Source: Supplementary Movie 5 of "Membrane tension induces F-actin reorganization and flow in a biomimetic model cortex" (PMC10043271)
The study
The authors build a cell-free model of the cell cortex by enclosing purified actin, with or without myosin, in giant liposomes. They film the liposomes on a sticky surface to ask how stresses in the membrane and in the actin layer affect each other.

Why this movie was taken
It follows one actomyosin liposome on a coverslip coated with 2 mg/ml poly-L-lysine, whose positive charge attracts the negatively charged membrane. Inside are actin, the branching nucleator Arp2/3 (activated by membrane-bound VCA), cofilin, gelsolin and skeletal muscle myosin II filaments. The myosin inhibitor blebbistatin is present; 488 nm light is used to deactivate it. Panels: fluorescent actin (top left), fluorescent myosin (top right), DIC transmitted light (bottom left), overlay with actin red and myosin green (bottom right). The membrane is not labelled in a channel of its own. The focal plane is not stated for this movie. Printed clock 0.0 to 6.5 min, 14 frames, so about 0.5 min apart. Scale bar 10 µm.

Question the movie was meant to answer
On an adhesive surface, how do the liposome's appearance in DIC and the distribution of its actin and myosin change over time, if at all?

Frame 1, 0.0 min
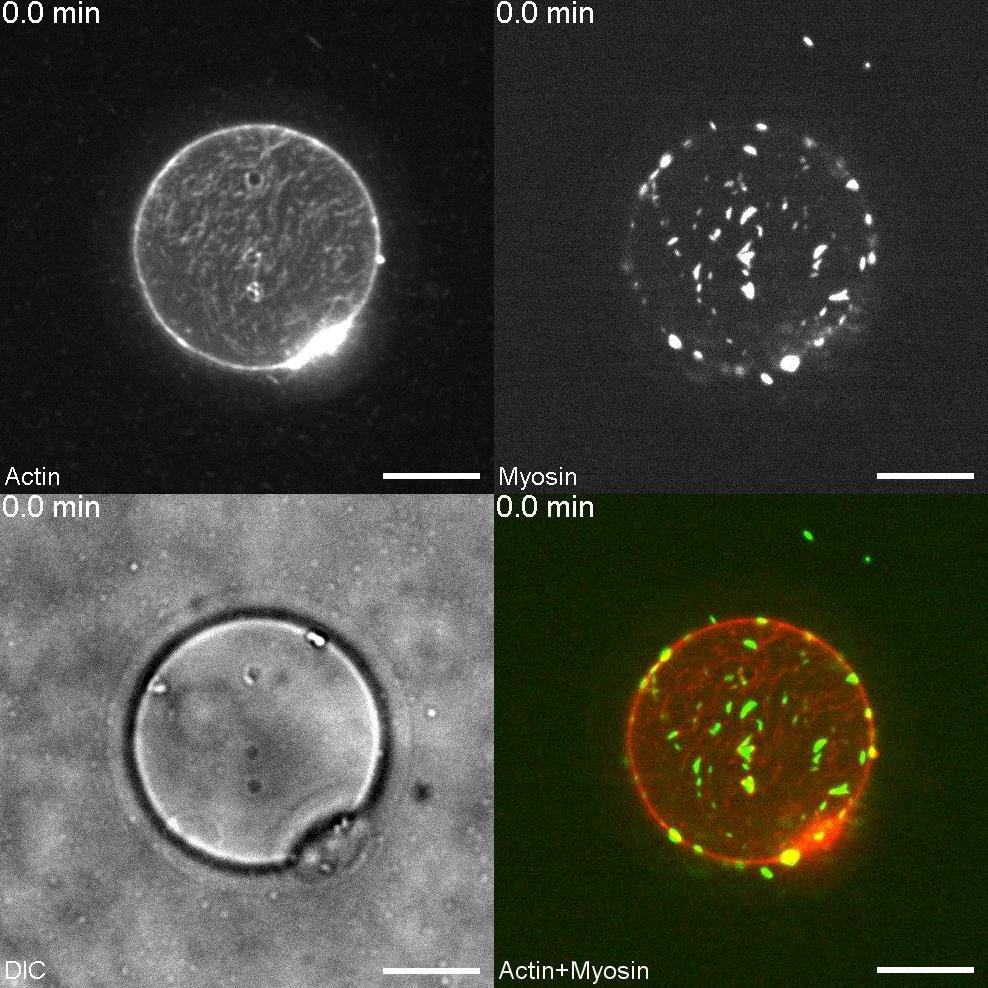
This is a stripped-down cell cortex: a giant liposome about 25 µm across, holding a thin actin layer against its inner membrane. Membrane-bound VCA activates Arp2/3, which nucleates branched filaments at the lipid surface. Cofilin severs filaments and gelsolin severs and caps them, keeping them short. Myosin II filaments can pull on this network once 488 nm light inactivates blebbistatin. Meanwhile, poly-L-lysine attracts the negatively charged membrane, and spreading on it should raise membrane tension. The experiment asks how adhesive stress on the membrane and contractile stress in the actin shell act on each other.

At this moment the shell is still spread around the liposome. Actin forms a nearly continuous rim, and a fine mesh covers the disc, probably because the focal plane lies near the adhered face. Myosin sits in many separate, often elongated clusters along the rim and over the mesh, so it has not gathered the network into one mass. One dense actin patch already exists at the edge, where DIC shows a small body indenting the outline; it could be a local actin aggregate or an attached smaller vesicle. Strong DIC edge contrast indicates that the lumen and outside solution differ in refractive index, as expected if the membrane is largely sealed.

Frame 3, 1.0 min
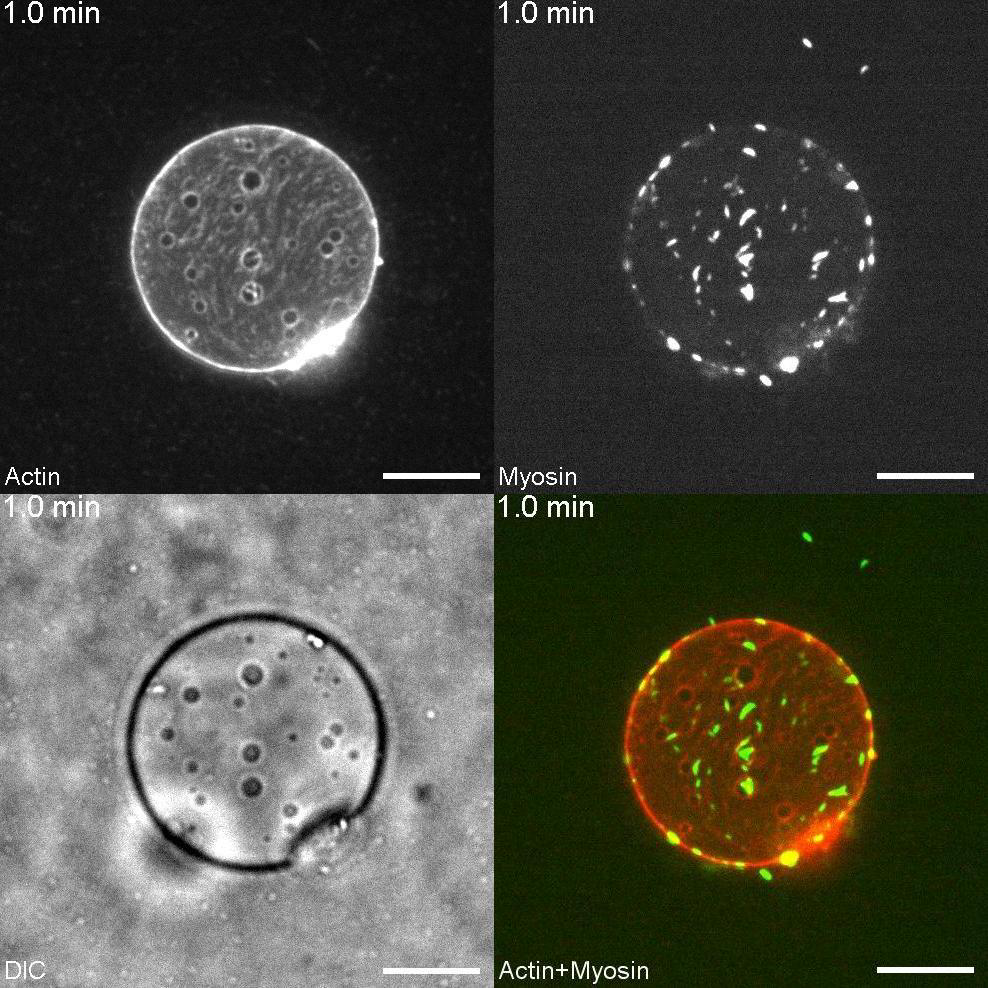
The liposome is forming round pockets across its adhered face, while its actomyosin has barely rearranged. Three small actin rings were already present; they enlarge, and by 1.0 min a dozen or more others have appeared, mostly in the second half-minute. Each large ring is also a round body in DIC, so these are not simply holes in the actin mesh. Their actin-bright rims and dim centres suggest fluid trapped between membrane and glass, bowing the membrane and its actin lining inward. Poly-L-lysine adhesion probably squeezes outside solution into these blisters as the contact tightens, although internal vesicles or leakage through small pores could also contribute.

Myosin clusters keep their positions to within about 0.1 µm, arguing against network-wide contraction as the cause. The contact does not widen: its actin rim stays 12.8 µm in radius. The DIC edge, which lay slightly outside that rim, draws in toward it, thins and loses its bright inner fringe. The liposome is probably losing its overhang as it flattens, though a focus shift could look similar. The dark line itself deepens rather than fades, so lumen and outside solution show no sign of mixing.

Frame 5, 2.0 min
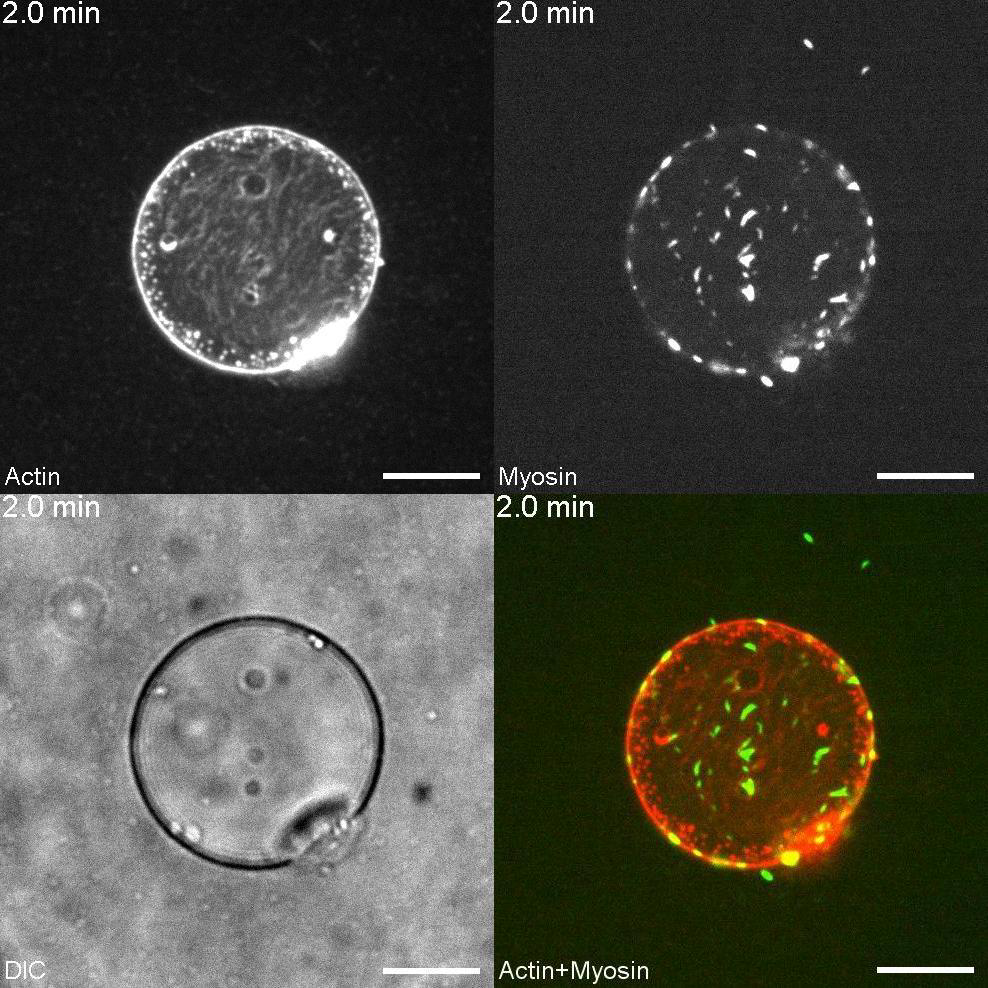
Most of the blisters have collapsed. Most were still enlarging at 1.5 min, but one near the side of the contact had already emptied, leaving a bright actin crescent on its rim. Within the next half minute all but about three vanish from both actin and DIC, and a second compact deposit appears where a pair of pockets stood on the opposite side. The actin lining probably crumples or collects as a pocket empties. At most other sites the mesh simply closes over. Such concerted loss fits trapped fluid draining better than internal vesicles.

The DIC edge thins further and now coincides with the actin rim, which fits a dome without overhang, or a focus shift. The line stays as dark as at 1.0 min, so the lumen has probably not mixed with the outside solution.

Actin puncta, first clearly seen along parts of the rim at 1.5 min, roughly double in number and form a band just inside nearly the whole edge. They may be actin aggregates or small actin-lined membrane folds; the contact has not extended, so they are not pockets trapped by an advancing edge. Between them the mesh begins to dim. Myosin clusters barely move, so network-wide contraction is not driving this.

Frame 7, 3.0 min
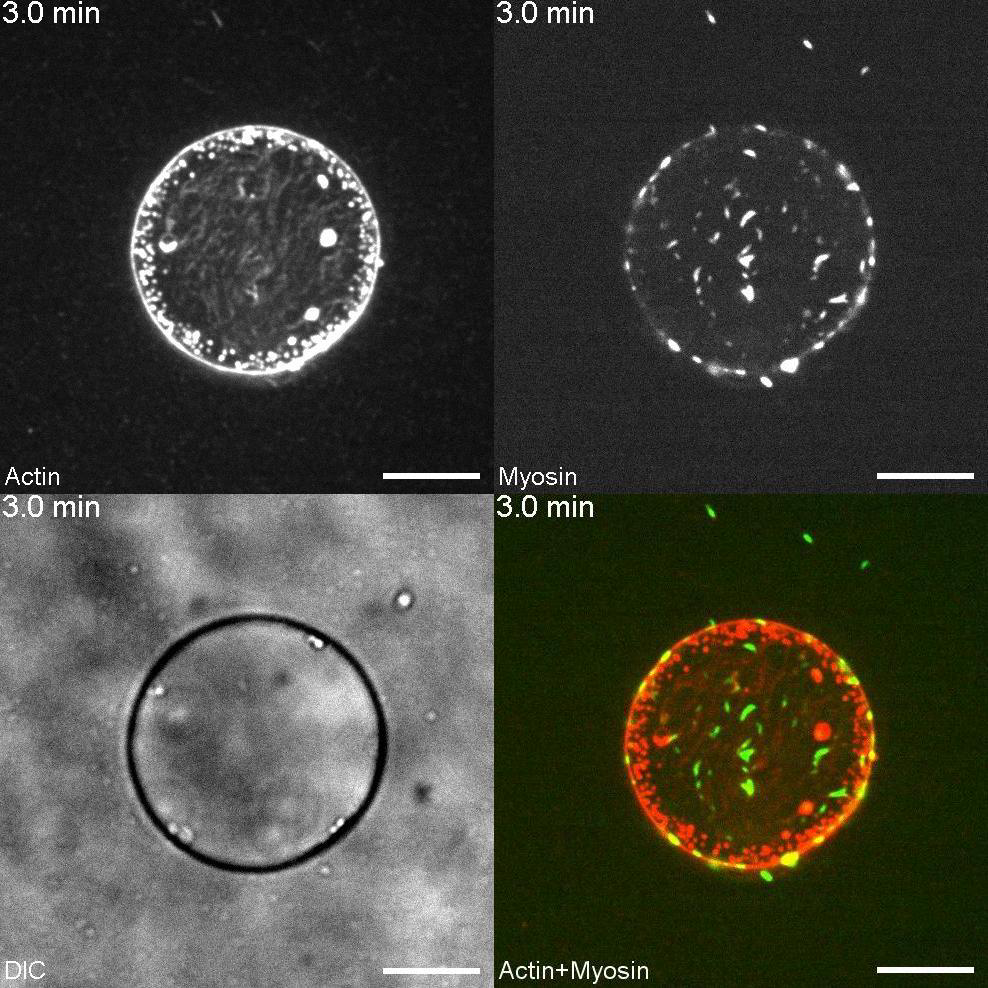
The actin lining is gathering into patches at the contact edge while the mesh between them thins. The puncta in the band rise from about 90 to 130, growing brighter and more crowded, as the inner mesh loses roughly a third of its signal over the same minute. Filaments or monomer may be moving from mesh to puncta; the mesh held steady under the same illumination before 1.5 min, so bleaching alone is a poor explanation. Adhesion tension may favour local Arp2/3 assembly or bunch existing filaments, though actin-lined membrane folds remain possible. Myosin clusters hold position and are mostly absent from the puncta, arguing against contraction.

Deposits at the sides fill out and two more appear by 2.5 min, one over a former group of small pockets and the other about 2 µm from a former pocket. They lack matching round bodies in DIC, so they are probably dense actin, perhaps linings left by collapsed blisters. The last pockets shrink to wrinkles.

Also by 2.5 min the indenting body and most of its actin haze have gone, leaving a brighter rim segment and a smooth, round outline. The body may have detached, burst or merged, which half-minute sampling cannot separate. The contact does not measurably widen. The DIC edge thickens slightly without fading, so the lumen still seems largely unmixed.

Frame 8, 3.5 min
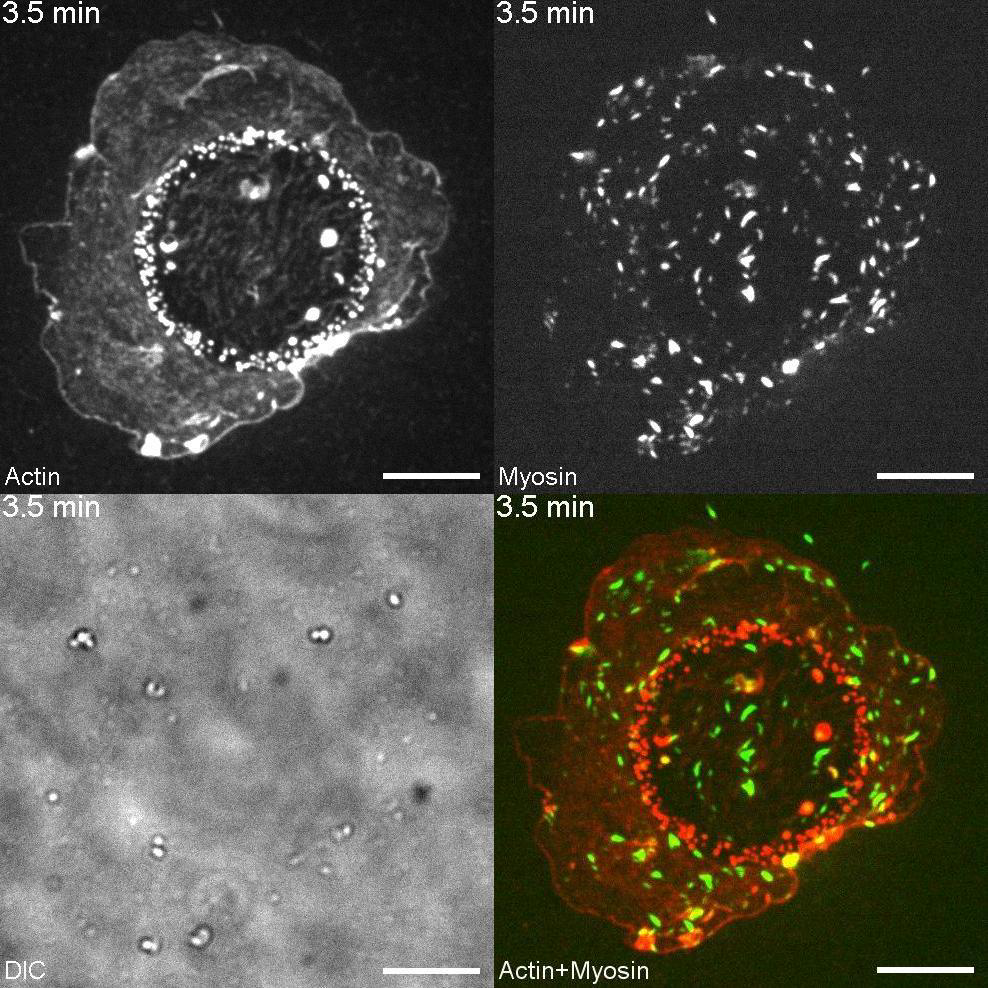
The liposome has ruptured, and its upper membrane with the attached actomyosin has opened out over the poly-L-lysine. In one half-minute interval the dark DIC edge vanishes and a thin, lobed actin sheet surrounds the old contact. The actin-covered area is now roughly two and a half times the former disc, as expected if a dome flattened onto the glass. Adhesion probably raised tension until a pore opened irreversibly and emptied the lumen. In another system, adhering vesicles with a cortex burst where cortex-free ones did not, because the cortex ties up the spare membrane needed to spread [PMC6301914]. The sheet is nearly absent beside the bright rim segment, so the pore may have opened there, but the opening itself was not captured.

Inside the old contact, the puncta, large deposits and most myosin clusters stay in place, so they were already anchored at the surface. One new actin deposit with hazy myosin appears where the largest blister had been, perhaps cortex that settled onto that site during the collapse. Myosin from the rim and dome is now scattered across the sheet, not pulled into one mass. No slow network-wide contraction preceded the rupture, though one shorter than the sampling interval would be missed. Several dense actin deposits near the sheet's edge match refractile DIC bodies, probably crumpled cortex or small membrane remnants.

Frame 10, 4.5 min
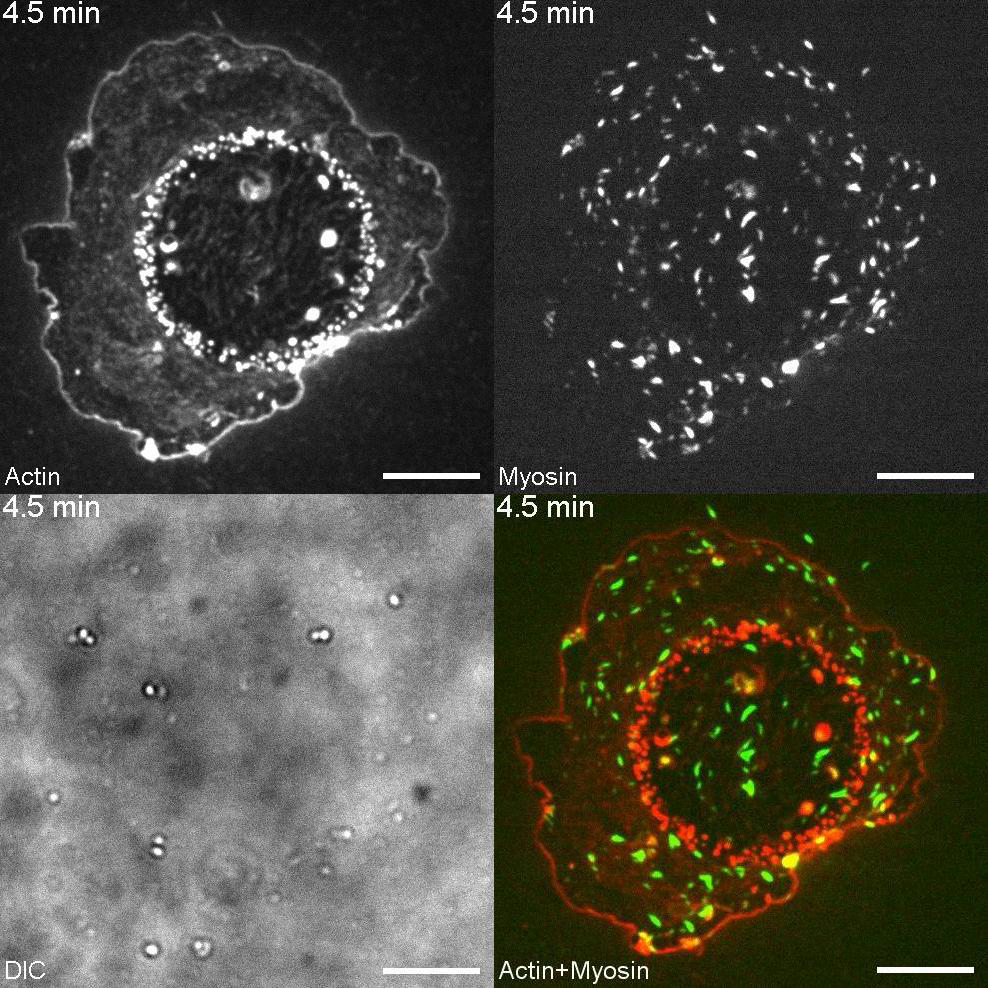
The ruptured cortex has stopped spreading and is settling onto the glass, while its actin redistributes. The sheet's lobed outline moves outward by only about 0.3 µm, all before 4.0 min, and the DIC edge does not return, so the rupture has not reversed. A long actin fold in the flap disappears by 4.0 min, and hazy myosin there and at a nearby edge resolves into discrete clusters, probably as raised or crumpled cortex flattens.

Actin meanwhile brightens into a continuous line along the sheet's outer margin, by about a quarter, and almost all of this happens by 4.0 min. The mesh behind it dims by about a third by 4.5 min and patchy gaps open. Filaments could be collecting at the membrane edge, or the edge could be curling or settling into focus. With the lumen open, dilution of monomer and continued severing by cofilin and gelsolin may also thin the mesh. Bleaching could dim the sheet, but not brighten its rim.

The old contact barely changes, and most myosin clusters stay put. This stillness does not show whether adhesion is resisting contraction or the motors are simply not pulling.

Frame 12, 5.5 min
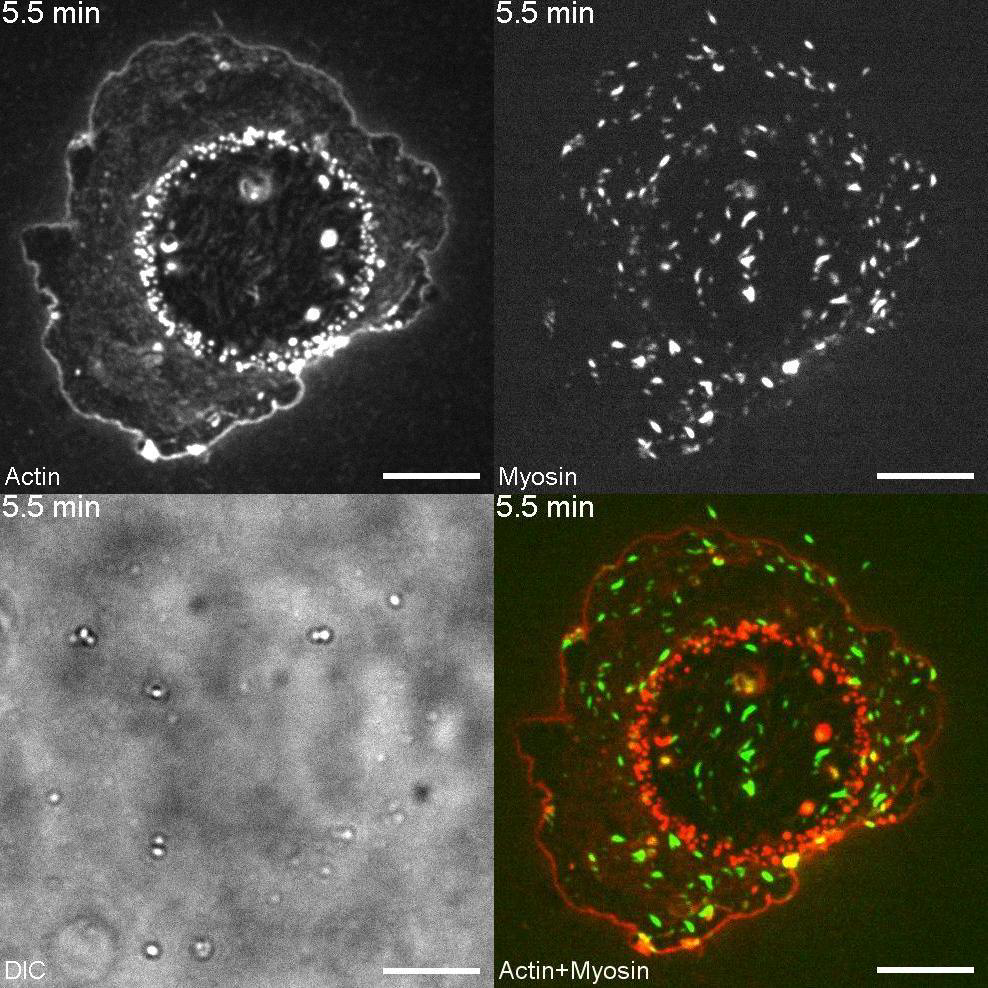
The ruptured cortex has essentially come to rest: it neither spreads further nor retracts, and the puncta, dense deposits and myosin clusters keep their positions. The sheet's actin mesh dims further and its gaps stay open, while its margin no longer brightens and begins to fade slightly. Actin collection or curling at that edge has therefore probably stopped, and slow filament loss or bleaching could explain the remaining dimming.

Three myosin clusters remain fixed beyond the actin margin, one beside a faint actin streak. They were not thrown out by the rupture: two were already there at 0.0 min and the third had arrived by 2.5 min, before the liposome opened. They are probably stray protein from the surrounding solution stuck directly to poly-L-lysine, which can also bind negatively charged proteins.

Stillness does not show that myosin is pulling against the surface. Residual blebbistatin, or ATP dilution after the lumen opened, could leave the motors inactive or locked onto actin.

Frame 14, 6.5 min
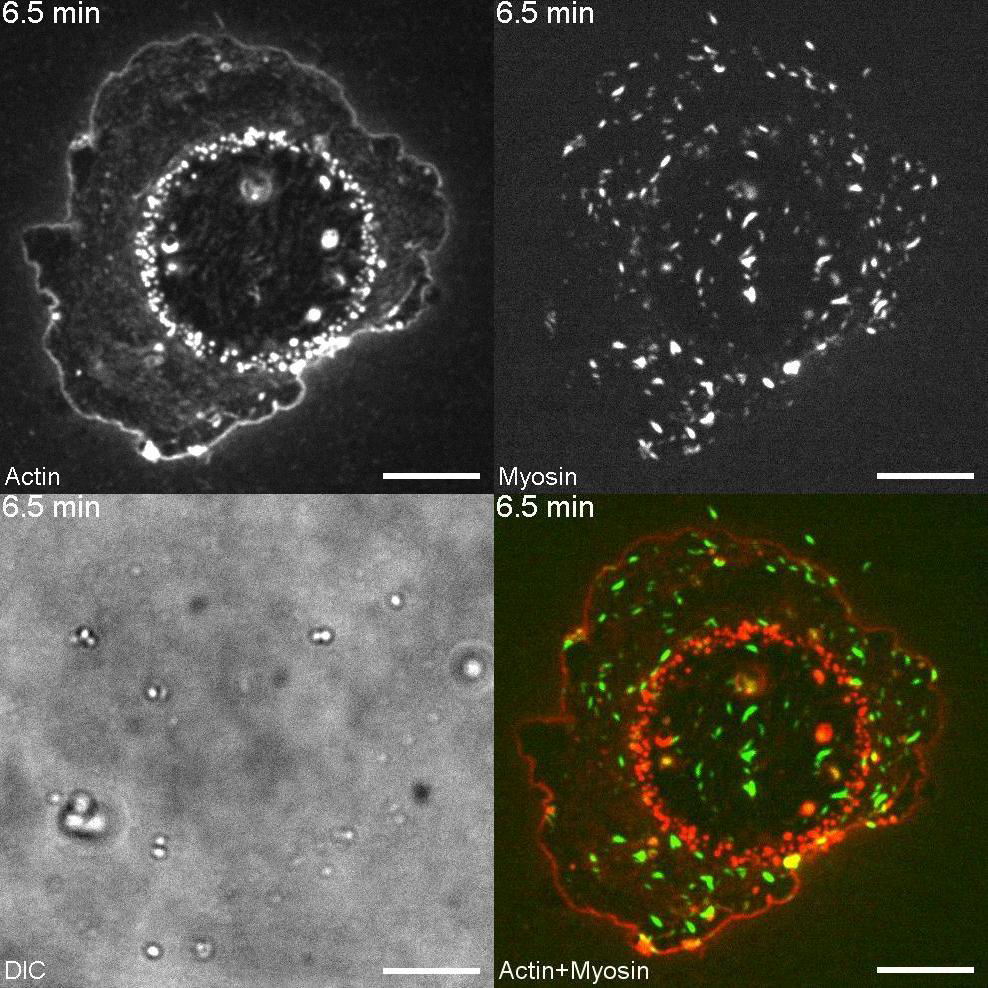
The ruptured cortex stays at rest through the end of the movie. Its lobed margin, puncta ring, dense deposits and myosin clusters all keep their positions, and the actin mesh dims slightly at most, so filament loss and bleaching remain inseparable. The refractile body that appears over one flank in DIC by 6.5 min has no actin or myosin counterpart. It was at the field edge half a minute earlier, so it is probably a vesicle or debris drifting above the sheet.

The puncta and large deposits inside the old contact still have no clear DIC bodies, which favours dense, low-lying actin. Small membrane folds filled with the same solution could be equally invisible.

Over the whole movie, the adhered cortex first gathered actin into peripheral puncta and into deposits mostly at collapsed blisters, then opened in one abrupt, irreversible step, never pulling its myosin into one mass. That fits adhesion-driven membrane rupture, with the actomyosin left lying on the glass and probably held there by its membrane, but local myosin stress before rupture cannot be excluded.

